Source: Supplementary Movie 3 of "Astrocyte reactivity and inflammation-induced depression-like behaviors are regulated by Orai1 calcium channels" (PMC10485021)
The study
The authors delete Orai1, a store-operated calcium channel, from mouse astrocytes and test its role in astrocyte calcium signalling, gene expression, metabolism, brain inflammation and behaviour. Body-wide inflammation is induced by injecting lipopolysaccharide (LPS), a bacterial wall component, into the abdomen.

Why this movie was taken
It is one of four movies covering control and Orai1-knockout mice, each given saline or LPS. This one is from a control (WT) mouse given LPS about 18-24 h earlier. An AAV5 virus with an astrocyte-specific promoter (gfaABC1D) was injected into the hippocampus so that astrocytes express the calcium sensor GCaMP6f (shown in grey, brighter when calcium rises). An acute brain slice was imaged by two-photon microscopy in the stratum radiatum of CA1, at room temperature, 1 frame per second for 180 s; no drug addition is described for this recording. The authors analyse the soma, primary processes and distal branches. The clock is in seconds; the scale bar length is not stated for the movie (20 µm in the related figure).

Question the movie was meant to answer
What spontaneous calcium activity does an astrocyte show after LPS, how often, and in which parts of the cell?

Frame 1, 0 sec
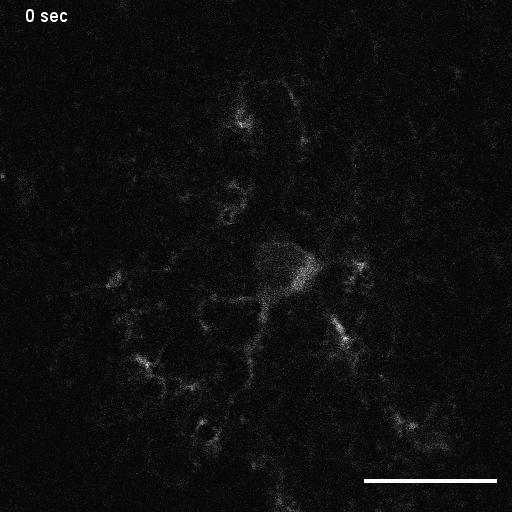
A single CA1 astrocyte sits near rest, with low cytosolic calcium in most of the cell. GCaMP6f is dim in the soma, where a faint rounded area, probably the nucleus excluding much of the sensor, is flanked by a brighter wedge of cytoplasm. A primary process leaves the soma and gives off a thinner, curving side branch. Other pieces of branch appear detached, probably because they enter and leave the thin optical section; some may belong to neighbouring astrocytes. Small loops probably outline unlabelled structures that the processes wrap around. A few distal segments are brighter than the soma, which could mean local calcium rises or simply more sensor in the focal plane; one frame cannot decide.

In astrocytes generally, transmitters such as ATP and glutamate act on Gq-coupled receptors, producing IP3 that releases calcium from the endoplasmic reticulum. Store depletion activates STIM proteins, which open Orai1 to admit calcium and support refilling and longer signals. Fine branches can also signal on their own, through calcium entry and mitochondria. LPS in the abdomen probably reaches this cell indirectly, through circulating cytokines and activated microglia. With Orai1 intact and no drug described, the recording asks whether spontaneous events stay in branches or spread into the soma, and how often.

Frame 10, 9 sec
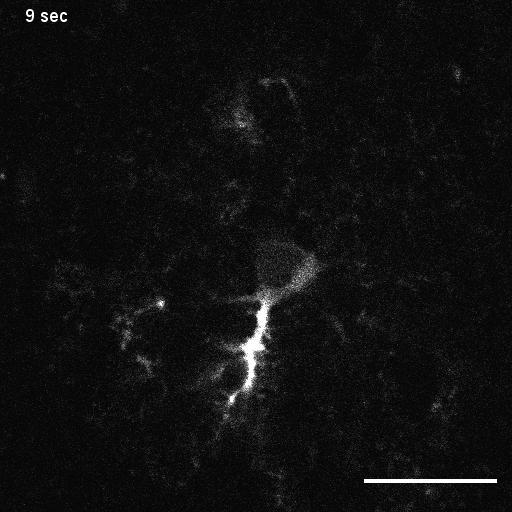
The astrocyte fires a strong calcium event in its primary process, and the event has not entered the soma. At 8 s only the inner half of the process, from beside its base to a swelling part-way along, is clearly raised; by 9 s GCaMP6f saturates the display along nearly the whole process, including short fine offshoots. The signal drops sharply at the process base and the somatic cytoplasm stays at rest. So abrupt a rise probably reflects regenerative IP3-receptor release from endoplasmic reticulum running along the process, with each site's calcium triggering the next; Orai1 entry would more likely sustain it than start it. The early rise suggests a start in the inner half, though one frame per second hides how it spread.

At 6 s the process's distal tuft and the side branch near the soma had brightened briefly, then faded by 8 s; whether they primed this event is unclear. Elsewhere, small distal spots turn on and off within seconds. The bright segment beside the soma at 0 s had faded by 2 s, so it was probably a local calcium transient rather than extra sensor.

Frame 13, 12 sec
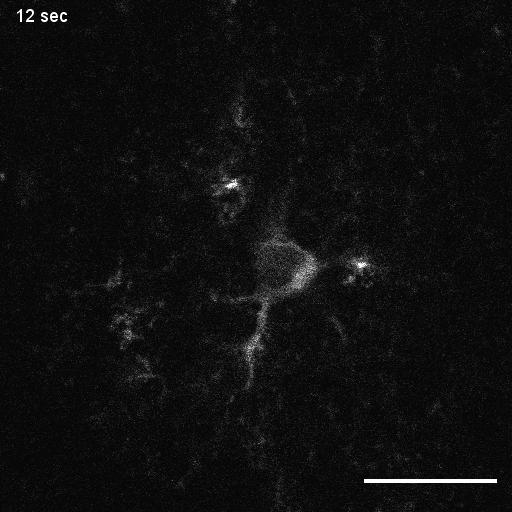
The astrocyte is clearing calcium from its primary process, while a weaker rise reaches the soma. The process stays very bright at 10 s; its outer half dims steeply by 11 s, but the stretch beside the soma holds until then and is only modestly bright at 12 s. The thin distal end fades first, as expected where membrane pumps have more surface per volume. SERCA pumps probably return calcium to the endoplasmic reticulum while plasma-membrane pumps expel it. The lack of a plateau argues against large sustained Orai1 entry here, though store-refilling influx could be too small to see.

The somatic cytoplasm brightens modestly from 10 s, and the side branch at the process base peaks around 11 s. This lag suggests diffusion of calcium, IP3 or calcium-bound sensor out of the process, without full regenerative release in the soma. At 12 s a short, blurred process on the nuclear side of the soma also brightens faintly, probably just out of focus.

Two compact branch sites now fire: one began weakly at 11 s, and the other, beside the soma, appears abruptly at 12 s. With no visible wave linking them to the process, they are probably independent microdomains.

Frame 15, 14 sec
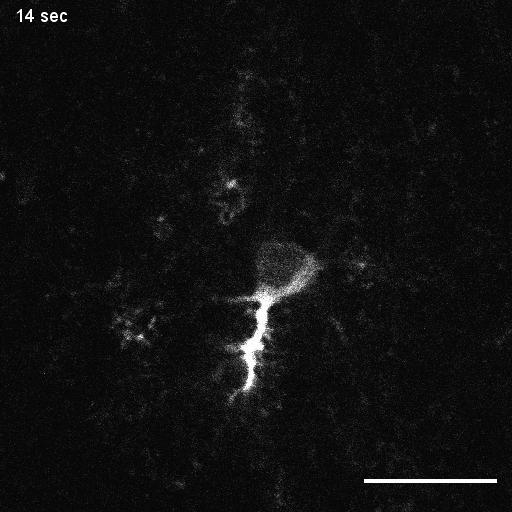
The astrocyte fires its primary process again, about 5 s after the first event, and this time from a slightly more distal start. At 13 s calcium rises at the mid-process branch point, which is the first swelling, and in the segment just beyond it, while the stretch next to the soma is modest and the far bend is barely raised. By 14 s the process saturates the display to its base and lights its short offshoots. Release therefore probably began around this swelling and spread both toward the soma and outward.

Such rapid re-firing suggests that IP3 persisted, its receptors recovered from calcium inhibition and the local store still held calcium. SERCA recapture could suffice; Orai1-supported refilling is possible but not shown.

The soma still does not fire: only its cytoplasm at the process base brightens clearly, with the adjoining side branch. The two compact sites fade as the process rises, supporting their independence, and the faint brightening on the nuclear side of the soma is gone by 13 s.

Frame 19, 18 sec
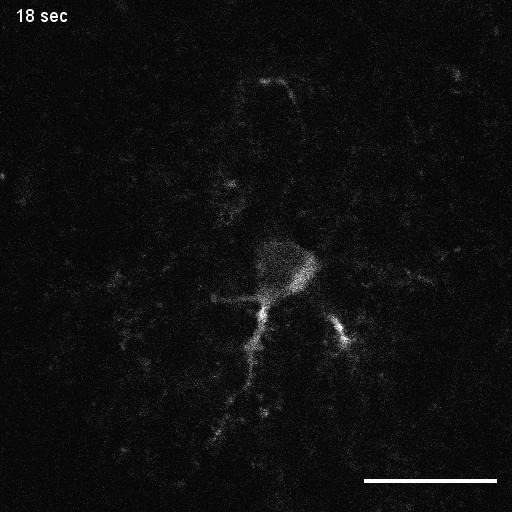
The astrocyte ends its second process event and clears calcium, while separate branches begin to fire. The main process stays saturated through 16 s, about a second longer than in the first event; its outer half then dims steeply at 17 s and the stretch next to the soma follows at 18-19 s. More IP3, slower clearance or some Orai1 entry could explain the extra second; saturation hides which.

At 15-16 s the signal also extends into the thin distal continuation, after the mid-process had risen, which supports a start near the first swelling and travel in both directions.

The soma responds only partly: its cytoplasm nearly doubles in signal at 15 s, then loses more than half of that rise by 16-17 s, while the presumed nuclear area rises little. This tracks the process and fits inflow from it rather than a somatic event of its own.

A short branch segment near the soma, faint until 16 s, fires at 17 s and strengthens at 18 s as the process decays. A curved distal branch beyond the nuclear side of the soma brightens at 18 s. Neither shows a visible wave from the process, so local triggering is likely, though out-of-plane links or a neighbouring astrocyte remain possible.

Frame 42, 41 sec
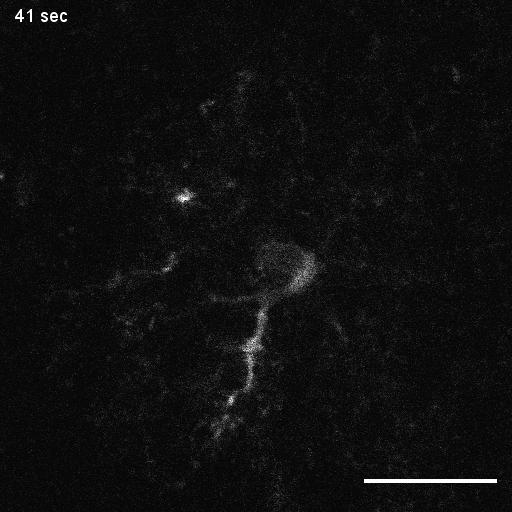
The astrocyte fires its primary process a third time at 39-40 s and is already clearing it at 41 s. The process and the short segment near the soma had returned near rest by 22 s, and the process stayed quiet for over ten seconds, which could reflect falling IP3, receptor inhibition or store refilling. It rises only slightly at 32-37 s. Between 38 and 39 s it jumps to near saturation from the first swelling through its distal bend, probably by regenerative IP3-receptor release. The stretch beside the soma rises only weakly and the soma does not respond, so this event stops short of the base that both earlier ones reached. By 41 s the main shaft has dimmed by about half while its distal tuft is still lit. Orai1 may contribute to refilling, but GCaMP6f in the cytosol does not report store content.

Meanwhile fine branches take turns. A cluster beside the soma is bright from 25 to 32 s, weaker at 33-35 s and partly bright again at 36-37 s, suggesting repeated local release or entry. The curve of a process on the opposite side of the soma brightens briefly at 29 s, and the tip of the side branch with a neighbouring branchlet around 30 s. A compact site switches on at 38 s and stays intense through 41 s.

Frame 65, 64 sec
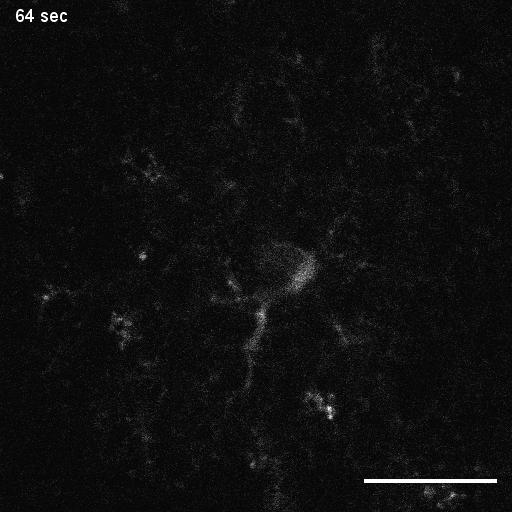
The astrocyte fires the outer half of its primary process again, and this time the order shows calcium moving toward the soma. The 39-40 s event is cleared by about 44 s. At 51-52 s the distal bend and fine tuft brighten without spreading, so IP3-receptor release there probably stayed below threshold. At 56 s sites beyond the process tip light; at 57 s the thin continuation and bend are bright; at 58 s the first swelling is brightest as the bend fades. The stretch beside the soma rises only slightly and the soma does not respond. This sequence fits a relayed release that fails near the base, perhaps through lower IP3, fewer receptors or a larger volume to fill there. The process is near rest again by 60 s, apart from small flickers near its base at 61 and 64 s.

Certain branch sites fire repeatedly. The compact site stays bright until 45 s, is silent from 47 to 53 s and is active again from 54 to 57 s; the side branch brightens at 45, 47 and most at 60 s. Spongy clusters, probably fine leaflets wrapping unlabelled neuropil, signal at different times. Such asynchrony favours local triggers, possibly nearby synapses, receptors or calcium entry. The soma stays steady, so these signals do not sum into a visible somatic response.

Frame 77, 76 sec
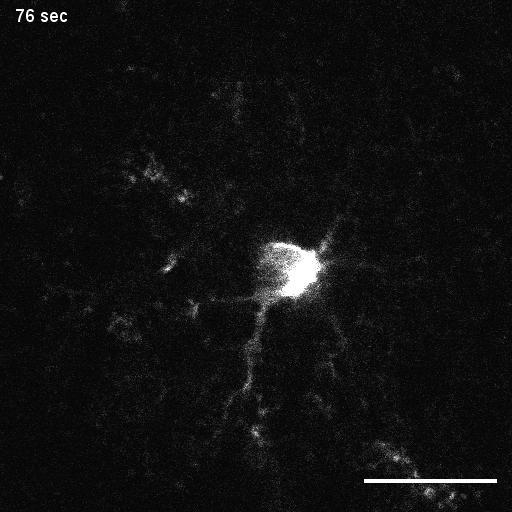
The astrocyte now fires in its soma, the first full somatic event. The somatic cytoplasm is at rest at 75 s and saturates the display by 76 s, which suggests regenerative IP3-receptor release from somatic endoplasmic reticulum rather than the weak inflow seen earlier. The presumed nuclear area rises less, as expected if it holds less sensor.

The primary process is not an obvious trigger. Its far tuft lights at 67-69 s and fades by 71 s; the segment beyond the mid-process branch point then fires at 73-75 s. Yet at 75 s the stretch beside the soma is still at rest, and by 76 s the distal segment is fading. A process leaving the soma at its opposite pole is also at rest at 75 s, apart from a weak spot at 65-67 s that did not spread. Release therefore more likely began in the soma or in an out-of-plane process, although a wave faster than one second cannot be excluded. At 76 s the opposite-pole process brightens at its base, so calcium is probably spreading into it. The soma can therefore fire without a visible wave from its main process; whether Orai1 entry prolongs this event depends on how it decays.

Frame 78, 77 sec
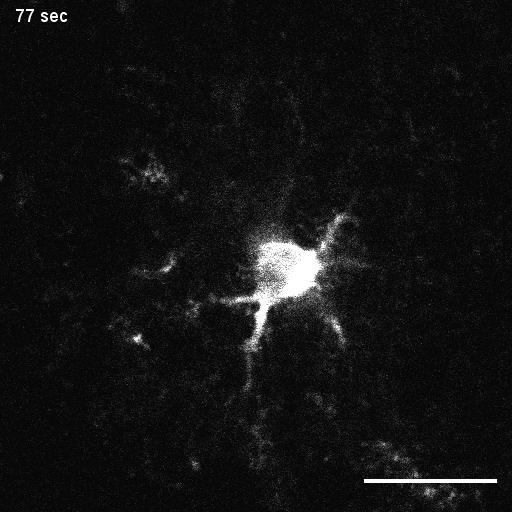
The astrocyte's somatic calcium event now spreads outward into several processes, the reverse of the earlier process events that stopped at the soma. At 76 s the primary process is only modestly bright; by 77 s its stretch beside the soma is intense as far as the first swelling, while the part beyond has dimmed. The side branch brightens at its base, the opposite-pole process brightens further along its curve, and another branch segment lights without a visible link to the soma. This graded pattern supports a somatic origin. If the bar is 20 µm, the strong signal advanced roughly 7 µm along the process within a second, fitting IP3-receptor release relayed along endoplasmic reticulum, with diffusion helping.

Signal also fills the presumed nuclear area, lagging the cytoplasm, probably because calcium enters through nuclear pores, though cytoplasm above or below may contribute. Farther away, a compact site fires and a curved branch stays active, probably independently. The soma remains saturated, so any Orai1 contribution is still hidden.

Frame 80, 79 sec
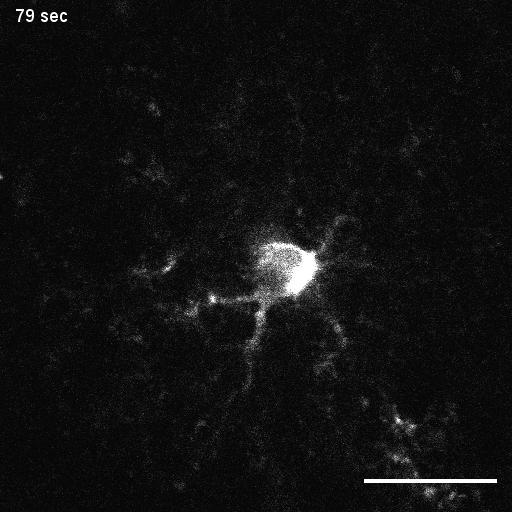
The astrocyte is now clearing calcium from its processes faster than from its soma, and the outward spread has largely stopped. The primary process dims beside the soma at 78 s and further by 79 s. Its first swelling and a short offshoot are still lit at 78 s, but the thin continuation beyond stays weak. Release therefore probably failed to regenerate there, perhaps because IP3 was low or the receptors and store had not recovered from the firing at 74 s. The opposite-pole process also fades, consistent with more pump-bearing membrane per volume.

The cytoplasmic wedge remains saturated, while the presumed nuclear area dims inside a brighter rim. Since nuclear calcium usually clears slowly through the pores, this quick fall suggests that overlying cytoplasm supplied part of the signal there.

The outer end of the side branch brightens to a compact spot at 79 s while its inner stretch dims, suggesting local release, possibly triggered by the somatic event. A distant cluster lights at 78 s without a visible connection. About 3 s of somatic saturation cannot separate continued release from Orai1 entry.

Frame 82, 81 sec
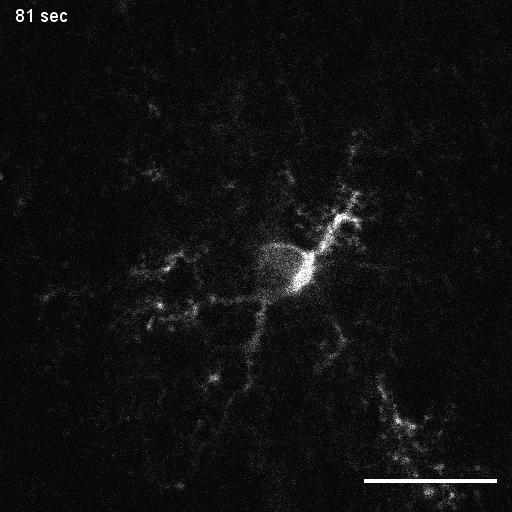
The astrocyte is clearing calcium from its soma while the opposite-pole process fires a second, stronger response. This process is dim at 79 s and brightens modestly along the stretch nearest the soma at 80 s. By 81 s it is intense around its curve, with fine offshoots and a thin continuation lit. That order fits outward spread, and a rise against the falling somatic signal points to fresh IP3-receptor release rather than passive inflow. IP3 or calcium from the soma may have primed it, but a local trigger is possible.

The somatic wedge shrinks at 80 s and mostly leaves saturation by 81 s, with no clear plateau so far. This argues against large sustained Orai1 entry, though not smaller store-refilling influx.

Along the side branch, the compact spot fades as sites farther out brighten at 80 s, suggesting outward relay or sequential local events. The primary process does not re-fire.

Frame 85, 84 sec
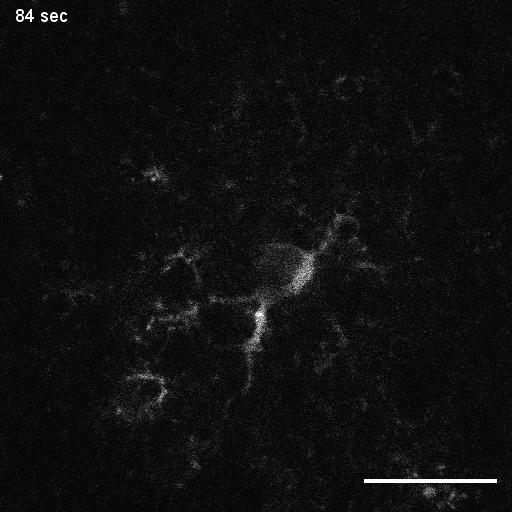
The astrocyte keeps clearing calcium from its soma while its primary process begins firing again from a site near the base. A compact spot just below the soma flares at 82 s, fades at 83 s, and at 84 s the same site leads a brighter rise reaching the first swelling. With somatic calcium falling throughout, this is probably new release rather than inflow. The 82 s flare resembles a puff from a cluster of IP3 receptors that failed to propagate, and the second release recruited its neighbours. The earlier process event began farther out, so this process has more than one possible trigger site. The thin continuation is only weakly raised, so spread is limited so far.

The opposite-pole process is still strong at 82 s but nearly spent by 84 s. The somatic wedge declines smoothly without a plateau, further weakening the case for large sustained Orai1 entry. Away from the soma, a looped branch lights at 84 s as another cluster fades, probably independently.

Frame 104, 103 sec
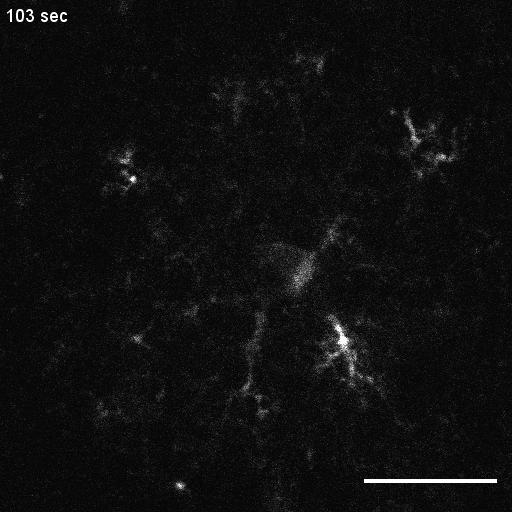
The astrocyte lets its soma settle near rest by about 86 s with no plateau, then sends another calcium event along its primary process. The base firing there is over by 85 s with no clear spread beyond the first swelling, so that release probably failed to propagate. At 91 s the process's distal tuft brightens; at 92 s the bend and the segment above it are intense; at 93 s the signal peaks from the first swelling to near the base while the distal part fades. If the bar is 20 µm, the front advanced roughly 7-8 µm in the last second, fitting IP3-receptor release relayed toward the soma. The somatic cytoplasm stays at rest, so the wave stops at the base, and by 94 s it is over. The distal branch point fires alone at 97-98 s.

Branches also fire in turn. The outer side branch and its neighbouring cluster are strongest at about 86-89 s, and the looped branch is active from 84 to about 94 s. A branched segment near the soma fires at 91 s, partly at 95 s and, with its offshoots, at 102-103 s. A distal branch lit at one short stretch at 100 s now involves its tuft, suggesting local spread.

One compact distal site stays bright without a break from 93 to 103 s; repeated release or sustained entry, possibly through Orai1, could explain this. A small spot on the opposite-pole process flickers from 99 s without spreading yet.

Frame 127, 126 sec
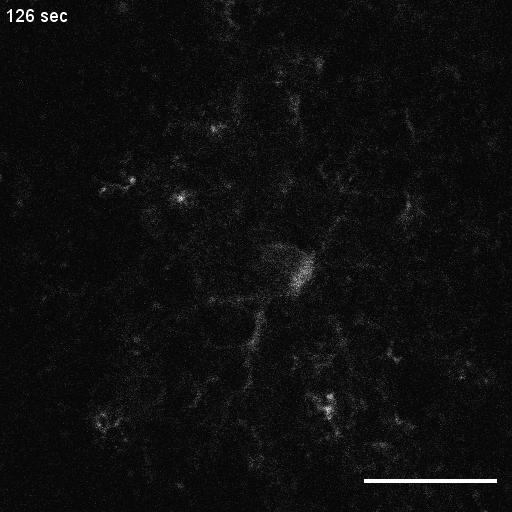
The astrocyte fires its opposite-pole process strongly at 104-106 s, without a full somatic response, then returns to branch signalling. The small spot that had flickered between the soma and the curve leads into this event: the process brightens there and around its curve at 104 s, peaks from curve to soma's edge at 105 s and fades by 109 s. The somatic cytoplasm beside it rises only about a tenth, so IP3-receptor release probably failed to cross into the soma. The branched segment that saturated at 103 s is almost back to baseline by 105-107 s, too brief for a large sustained Orai1 current. The primary process stays near rest throughout.

Fine branches take turns. One distal cluster, containing the long-lasting compact site, dims at 106-109 s and is bright again from 110 to 117 s; a branchlet beside the soma lights at 114-117 s, the side-branch spot at 118 s and a neighbouring cluster at 122 s. The branched segment fires again at 116 s, and leaflets beyond it stay partly active from 115 to 126 s, perhaps through successive small events. A compact site beyond the primary process's tip is bright at 103-104 s, silent from 106 to 120 s and bright again at 121-123 s, favouring repeated local release or entry. At 126 s a distal leaflet forms a small ring, probably around an unlabelled neuronal element.

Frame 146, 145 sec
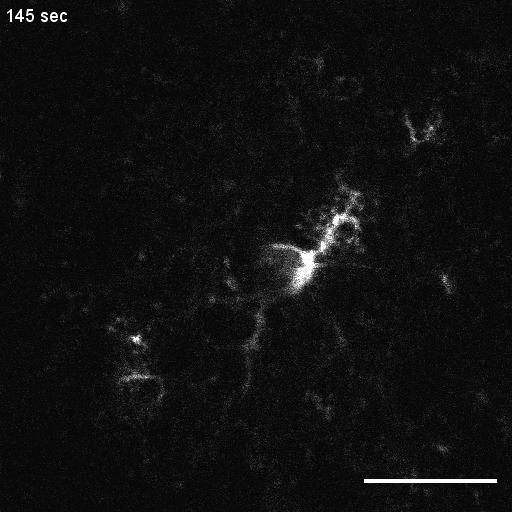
The astrocyte fires its soma a second time, led by the opposite-pole process. A small spot on that process, at the site seen before the 104 s event, lights at 142-143 s; at 144 s the process is bright from there to its curve while the soma is still near rest; at 145 s the somatic wedge saturates and the process is intense, with fine leaflets lit around it. The presumed nuclear area is still dim inside a bright rim. This order indicates that calcium release started in the process and invaded the soma. IP3-receptor release is the likely driver; any Orai1 contribution would have to show in the decay.

The same process had fired at 136-137 s, also after a weak spot, and faded by 139 s without the soma. The 8 s in between may have let receptors and stores recover while IP3 rose, so crossing into the soma appears conditional.

The primary process's distal stretch fires at 128-129 s and its distal branch point at 135 s, neither reaching the soma. Its inner half rises modestly at 143-144 s with the side branch, active from 141 s, then fades by 145 s.

One compact distal site, lit briefly at 127-131 s, stays bright without a break from 134 s, beside an arc-shaped branchlet active at 140-142 s, suggesting repeated release or sustained entry.

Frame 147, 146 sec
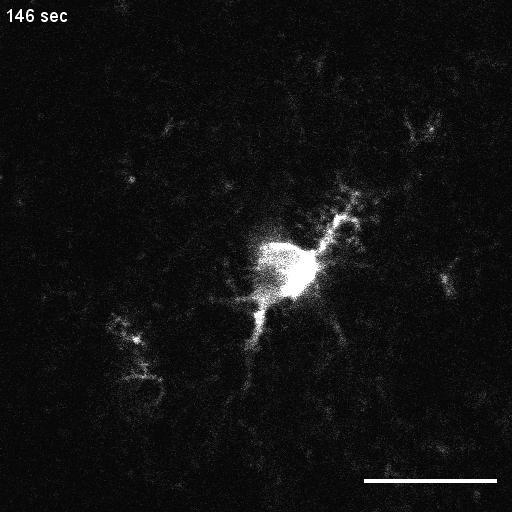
The astrocyte's calcium event now sweeps across the soma from the opposite-pole side and enters the primary process. At 145 s only the somatic wedge and the rim nearest the opposite-pole process were high. By 146 s the soma is bright nearly throughout, and the primary process is strongly lit from its base, fading toward the first swelling. The side branch brightens weakly at its root.

The opposite-pole process, meanwhile, has stopped rising and its outer part begins to dim while the soma still fills, as expected if it fired first. If the bar is 20 µm, the front covered roughly 8-10 µm in a second, fitting relayed IP3-receptor release.

The presumed nuclear area fills unevenly, with a dimmer patch on the side away from the wedge. Calcium may be entering through nuclear pores, though cytoplasm above or below could add signal. The compact distal site stays lit, probably independently.

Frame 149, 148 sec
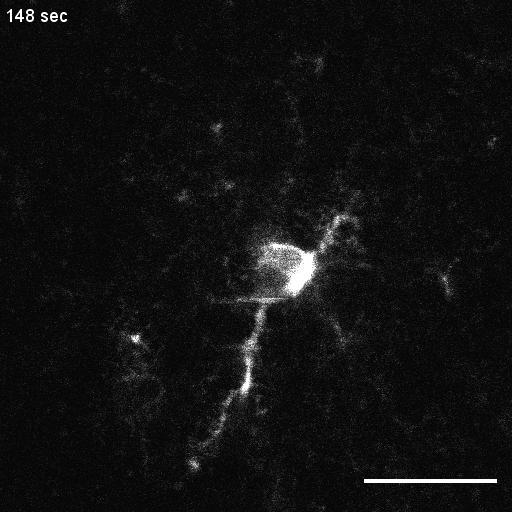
The astrocyte's calcium event now involves the outer primary process, past the first swelling where the spread stopped after the earlier somatic event. At 147 s that stretch is only weakly raised; by 148 s it is bright to the distal branch point at the process's bend, its strongest site, and a thinner signal reaches a compact spot at the distal tip, while the base dims. If the bar is 20 µm, about 20 µm lit within a second, faster than the 8-10 µm front seen before. Local IP3-receptor release at the distal branch point, which had already fired alone at 135 s, spreading both ways, therefore seems more likely than one wave from the soma, although incoming calcium or IP3 may have primed it.

The soma is clearing unevenly: the presumed nuclear area falls quickly, again suggesting overlying cytoplasm supplied part of its signal, while the wedge remains saturated, hiding any Orai1 contribution. The opposite-pole process keeps dimming. A short branch near the soma peaks at 147 s, and the distal arc-shaped branchlet fades while its neighbouring compact site persists, supporting separate control.

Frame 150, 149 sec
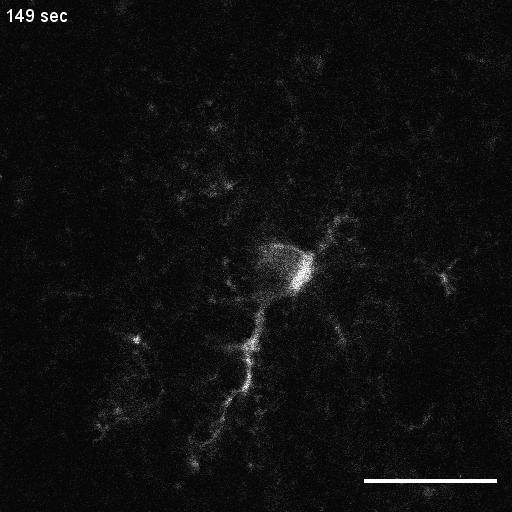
The astrocyte is clearing calcium from its soma while the primary process keeps its own signal, which supports local release there rather than overflow from the cell body. The somatic wedge shrinks and mostly leaves saturation by 149 s, after about 5 s at high level, somewhat shorter than the roughly 7 s of the first somatic event. With no plateau so far, large sustained Orai1 entry again looks unlikely, though smaller store-refilling influx could be hidden.

In the primary process, the distal branch point loses nearly half of its rise, while the thin continuation stays lit to its distal tip, only slightly weaker. The first swelling holds its signal and a short side offshoot there brightens, so the event is still moving toward the soma, probably as calcium or IP3 spreads inward or triggers a small release. The opposite-pole process keeps fading, as does the side branch's root.

Several distal sites rise as the soma falls: a star-shaped branchlet recruits its fine arms, and a leaflet cluster and a curved branch light. No visible wave joins them to the soma, so local triggers are likely. The compact distal site persists.

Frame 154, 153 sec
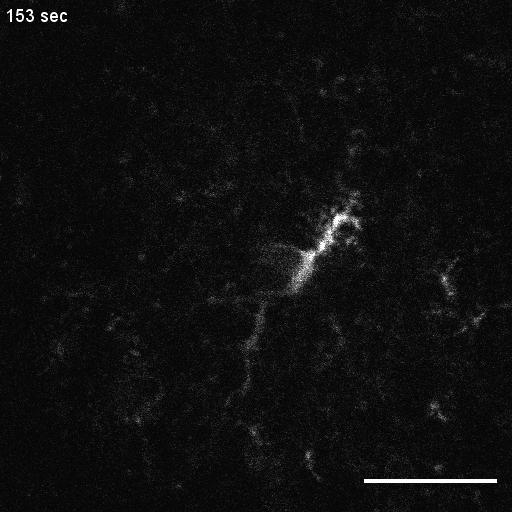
The astrocyte re-fires its opposite-pole process about 8 s after the second somatic event, again from its usual starting site. The process is nearly at rest at 151 s; a compact spot between soma and curve brightens at 152 s, and by 153 s the process is intense from the soma's edge through its curve, with surrounding leaflets lit. The same spot lit before the firings at 104, 136 and 144 s, so it probably marks a cluster of easily triggered IP3 receptors whose local puff recruits its neighbours in both directions. At 65-67 s a weaker puff there did not spread. The somatic wedge, fading without a plateau until 152 s, brightens again by about a third, most strongly beside the process, while the presumed nuclear area stays dim. Calcium is therefore probably entering the soma from this process, in the order seen at 144-145 s but weaker. Whether the soma will fire fully is open.

The primary process had dimmed sharply by 150 s, its thin continuation most. The compact distal site lit since 134 s also fades then, so that activity was prolonged but finite. Other distal leaflets fire in turn, probably independently.

